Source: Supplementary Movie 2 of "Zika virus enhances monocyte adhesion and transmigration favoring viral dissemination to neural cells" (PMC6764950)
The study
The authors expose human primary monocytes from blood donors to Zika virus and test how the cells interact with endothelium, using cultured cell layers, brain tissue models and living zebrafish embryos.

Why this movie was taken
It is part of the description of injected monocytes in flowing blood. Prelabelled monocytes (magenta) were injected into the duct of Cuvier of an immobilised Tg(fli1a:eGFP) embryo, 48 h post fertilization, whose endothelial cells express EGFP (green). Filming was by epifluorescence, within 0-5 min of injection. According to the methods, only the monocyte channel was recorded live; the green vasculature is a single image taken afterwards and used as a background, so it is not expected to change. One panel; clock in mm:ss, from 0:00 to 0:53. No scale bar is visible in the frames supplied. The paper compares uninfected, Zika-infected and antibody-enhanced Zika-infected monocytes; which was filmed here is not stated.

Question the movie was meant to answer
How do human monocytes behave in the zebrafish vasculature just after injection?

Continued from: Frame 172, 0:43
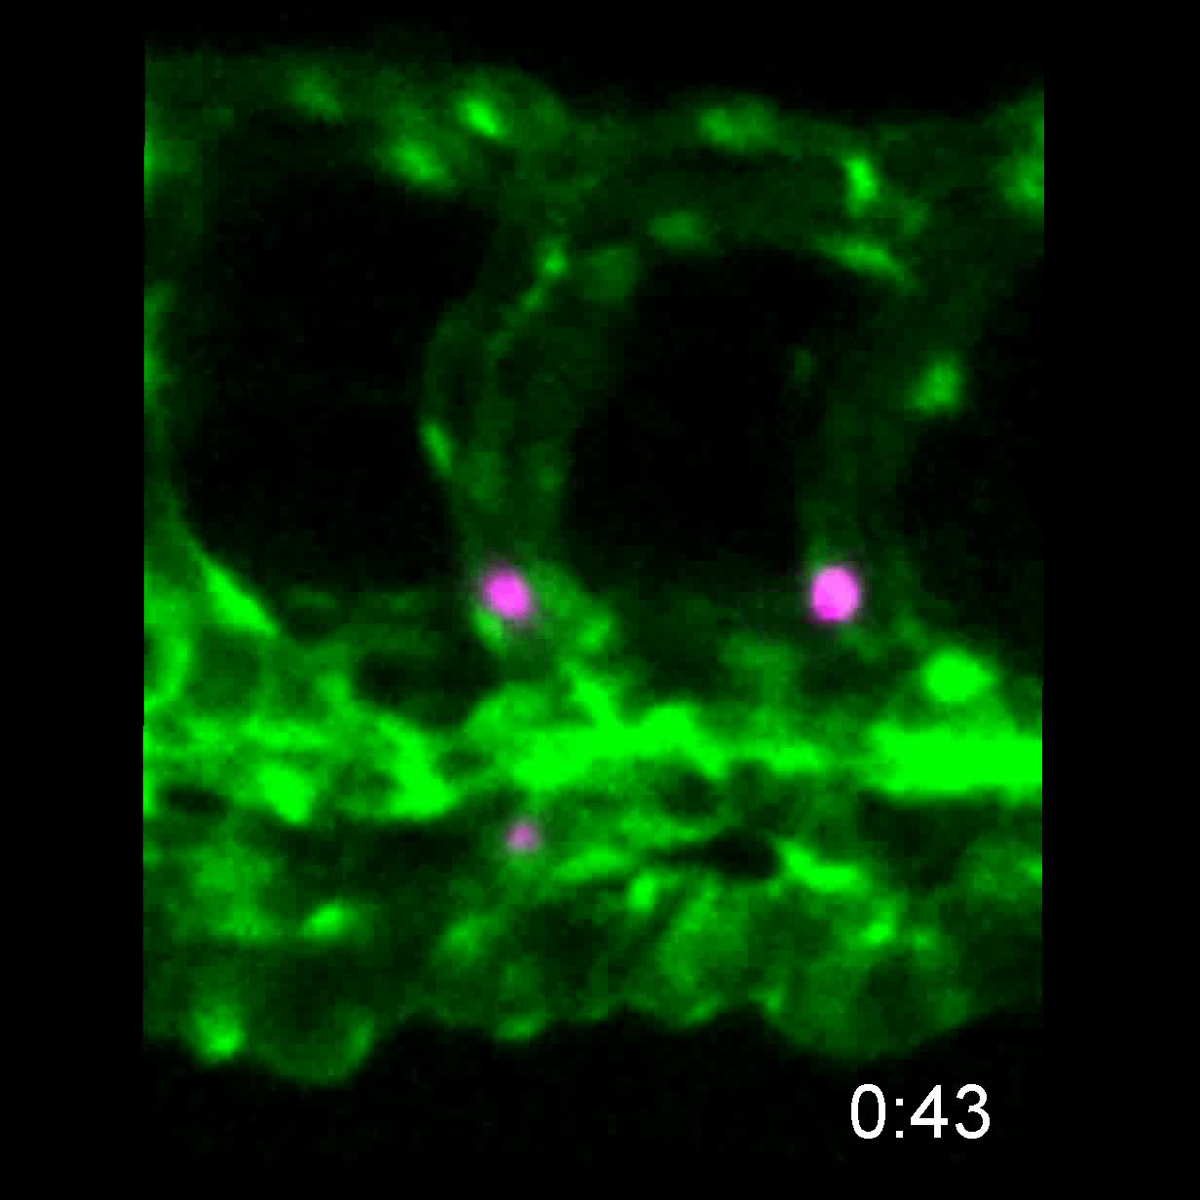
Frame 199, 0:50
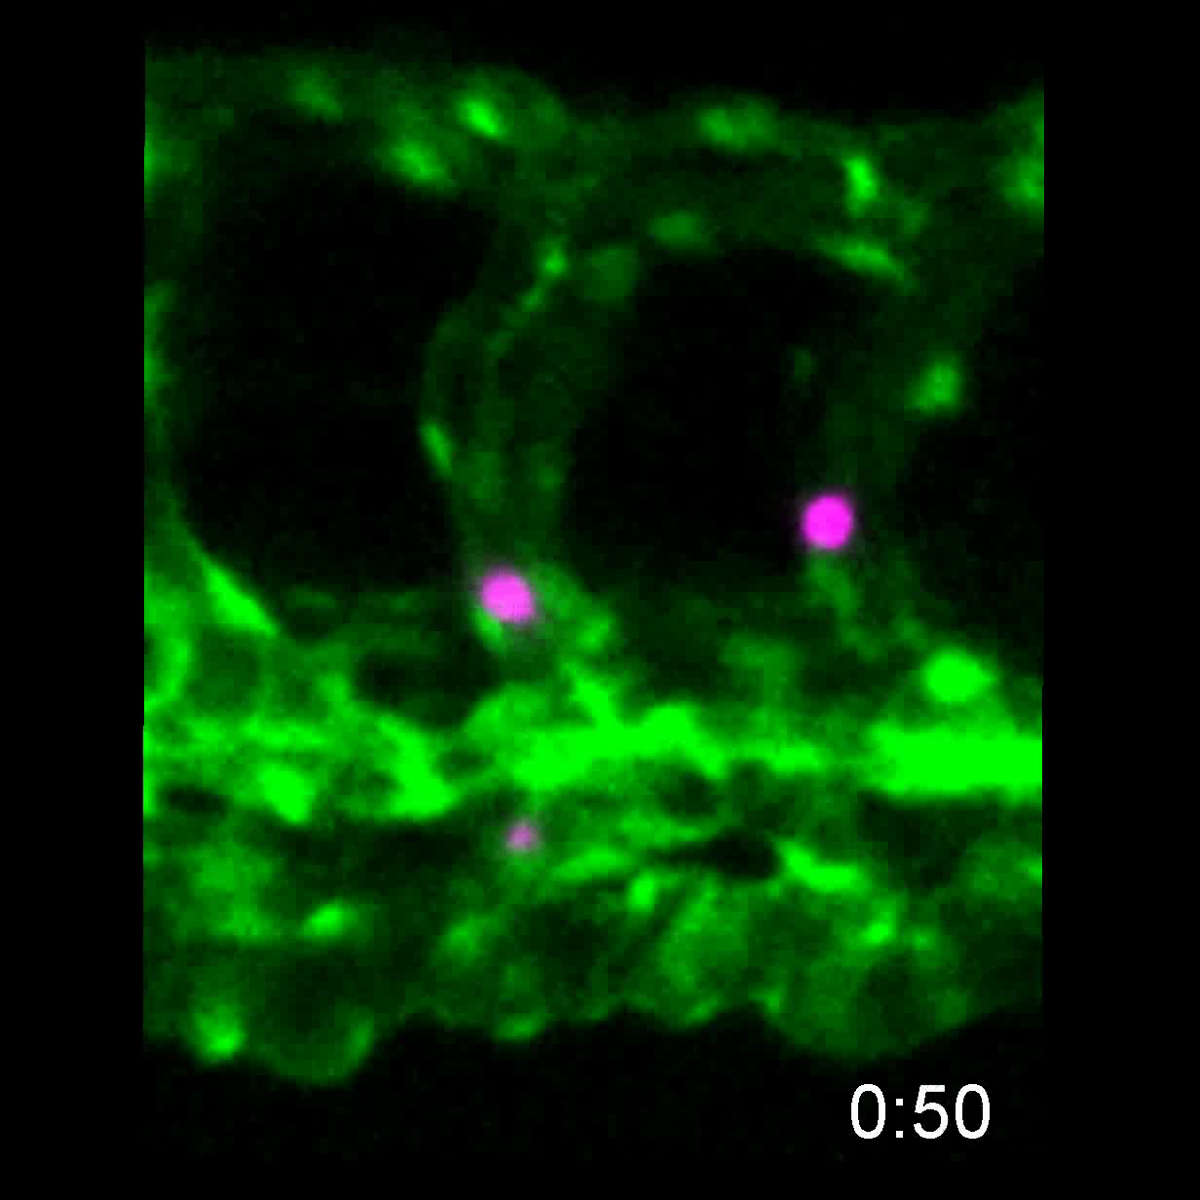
The freed monocyte has been carried into the next intersegmental vessel and has stopped there, so the same cell has apparently been held, released and held again. Between 0:43 and 0:44 it moves about 11–15 µm dorsally on the assumed somite size, braking within a second from roughly 30 µm/s to about 1 µm/s. It then creeps about 2 µm farther and is still from about 0:47. Such a graded stop fits a cell settling into a narrowing lumen, adhesive bonds gradually taking the load, or a failing local flow.

The monocyte rests along the vessel's headward wall and stays round. Other labelled cells climbed this outline earlier, which favours wall adhesion over a simple wedge, although left and right vessels may overlap. No passing monocyte is visible to report perfusion.

The cell left in the first mouth, probably the fourth, wavers in outline without net displacement, so neither spreading nor crawling is shown; it has been held for about 30 seconds. The small body remains lodged, adherent or in stagnant flow.

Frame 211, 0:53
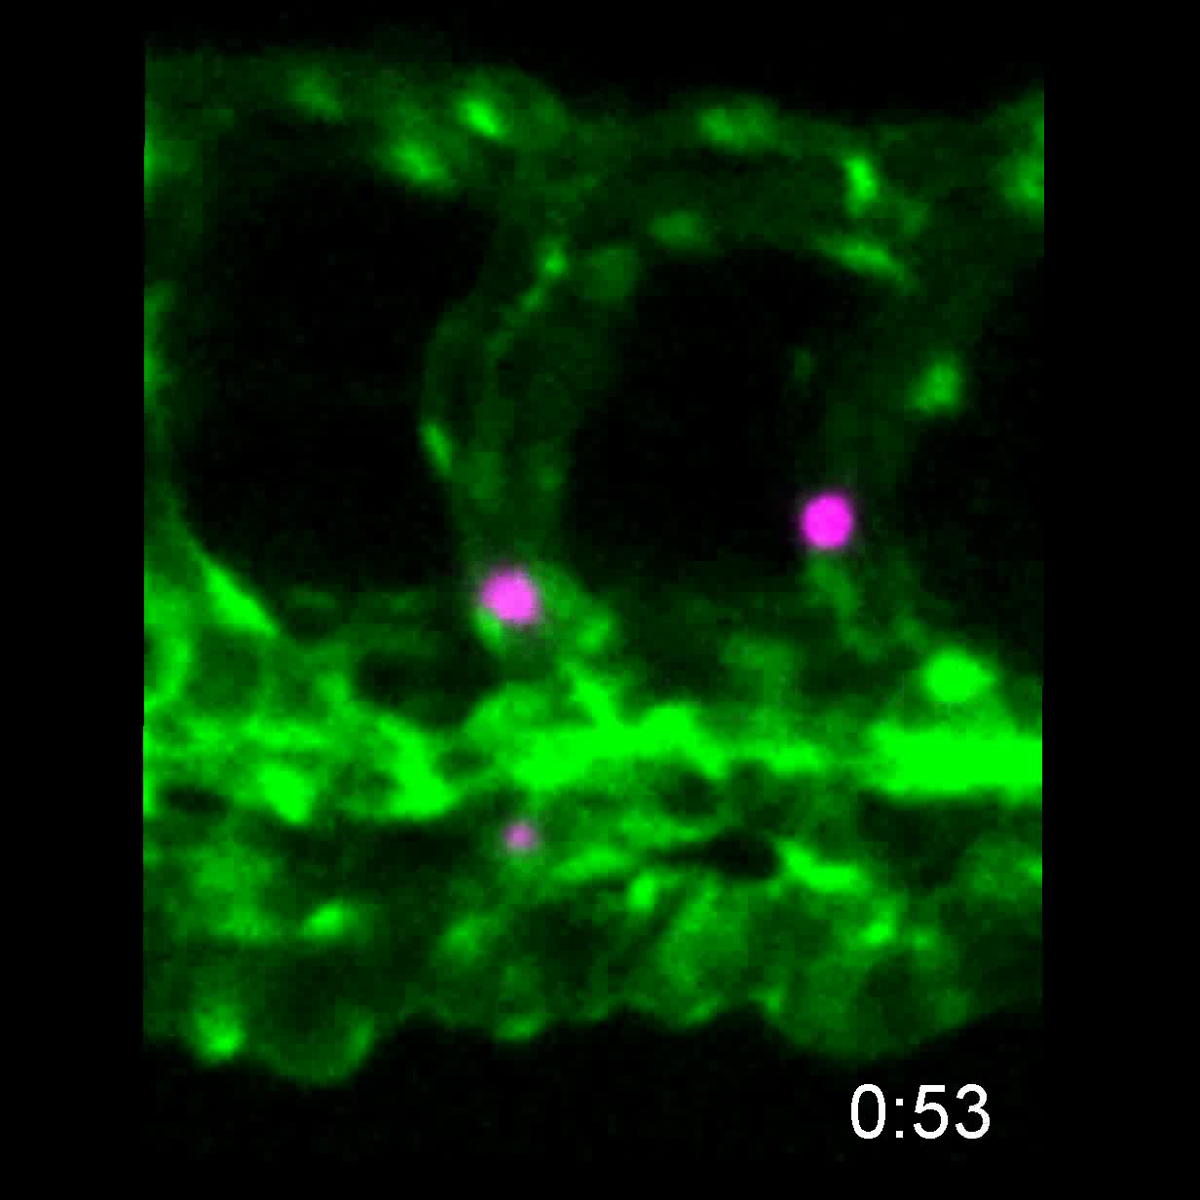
Arterial blood still flows briskly, yet the monocytes held in both intersegmental vessels stay put. A new monocyte enters around 0:51, covers about one intersegmental spacing in half a second and then roughly 0.6 in the next, or some 140 then 80 µm/s on the assumed somite size. It becomes more compact at the next root but leaves tailward by late 0:52, so it was not captured. General circulatory failure therefore cannot explain the arrests, although flow inside either intersegmental vessel remains untested.

The freed monocyte has now rested for about nine seconds, and the one in the first mouth, probably the fourth, for about 33. The latter's outline changes only slightly and reversibly; neither cell spreads or crawls measurably. The small body is also stationary.

Just after injection, then, most monocytes here travel with the blood, while a few stop at intersegmental vessels, at least one reversibly. Weak adhesion is plausible, but wedging is not excluded, and nothing here shows extravasation or an effect of infection.

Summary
The zebrafish heart drives blood, and the human monocytes in it, through the tail: probably tailward in the caudal artery, up some intersegmental vessels and headward through the venous plexus. Monocytes enter from about 0:05. Most cross the artery at roughly 50–300 µm/s (assuming 60–80 µm between intersegmental vessels; if nearer 50–60 µm, as in the companion movie's tail, speeds are about a fifth lower). They surge and slow as a heartbeat would predict; several tracked cells jump about every 0.75 s, which may be a faster beat sampled four times a second. Around 0:10 the third monocyte stops in an intersegmental mouth. The fourth slows along the artery wall, is swept up the next intersegmental vessel at 0:14, crosses dorsally, descends and joins the third by about 0:20. Arterial cells pass below at 0:22 and 0:26 without dislodging them. Plexus monocytes move unevenly, slowing at 0:23–0:27, yet one crosses freely at 0:30–0:31; none of full size is seen to arrest there. At about 0:40 one of the pair, probably the third, escapes, moves jerkily along the artery, enters the next intersegmental vessel by 0:44 and settles. Both cells stay unspread in place to 0:53 while another monocyte passes at 0:51–0:52. A small labelled body beneath the artery drifts, then stops.

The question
The movie answers partly. Just after injection, most monocytes are carried by the blood, while a few stop in intersegmental vessels, at least one reversibly. Transport is clearest at 0:05–0:09, 0:22, 0:30–0:31 and 0:51–0:52; holding from 0:10 onward; release and second arrest at 0:40–0:44. Slow movement at 0:11–0:14 and 0:41–0:43 fits rolling or repeated wall contact, but rotation and local flow were not resolved. Weak adhesion is plausible; wedging is not excluded. No spreading, measurable crawling or extravasation is seen, though 53 seconds is short for these. One embryo of unstated condition cannot show an effect of infection.

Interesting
1. The lasting arrests of full-size monocytes occur in intersegmental vessels, although the fourth cell first passed through one. Vessel calibre (about 6 µm lumen in other two-day embryos, PMC10721208), branch flow or local ligands could select these sites. In the companion movie, at six hours, labelled cells lie along the axial vessels and plexus and none is evident in intersegmental vessels, so early holds may be temporary, though conditions may differ. Confidence is moderate for the sites, low for cause. Inject inert beads of matched size and stiffness, block integrins, and map flow with red-cell tracers.

2. One monocyte, probably the third, is held, released and held again (0:10–0:53). This could be short-lived bonds or repeated lodging. Confidence is fairly high for the sequence, moderate for which cell left, low for mechanism. Track individually coloured cells in fast 3D, with and without integrin blockade.

3. The small body brakes to a stop beneath the artery (0:19–0:43). It could be a monocyte fragment, or an out-of-focus or poorly labelled cell, in stagnant flow or held by a macrophage or endothelial cell. Confidence in stopping is high, in identity low. Use membrane and nuclear dyes, confocal imaging and an mpeg1 macrophage reporter.

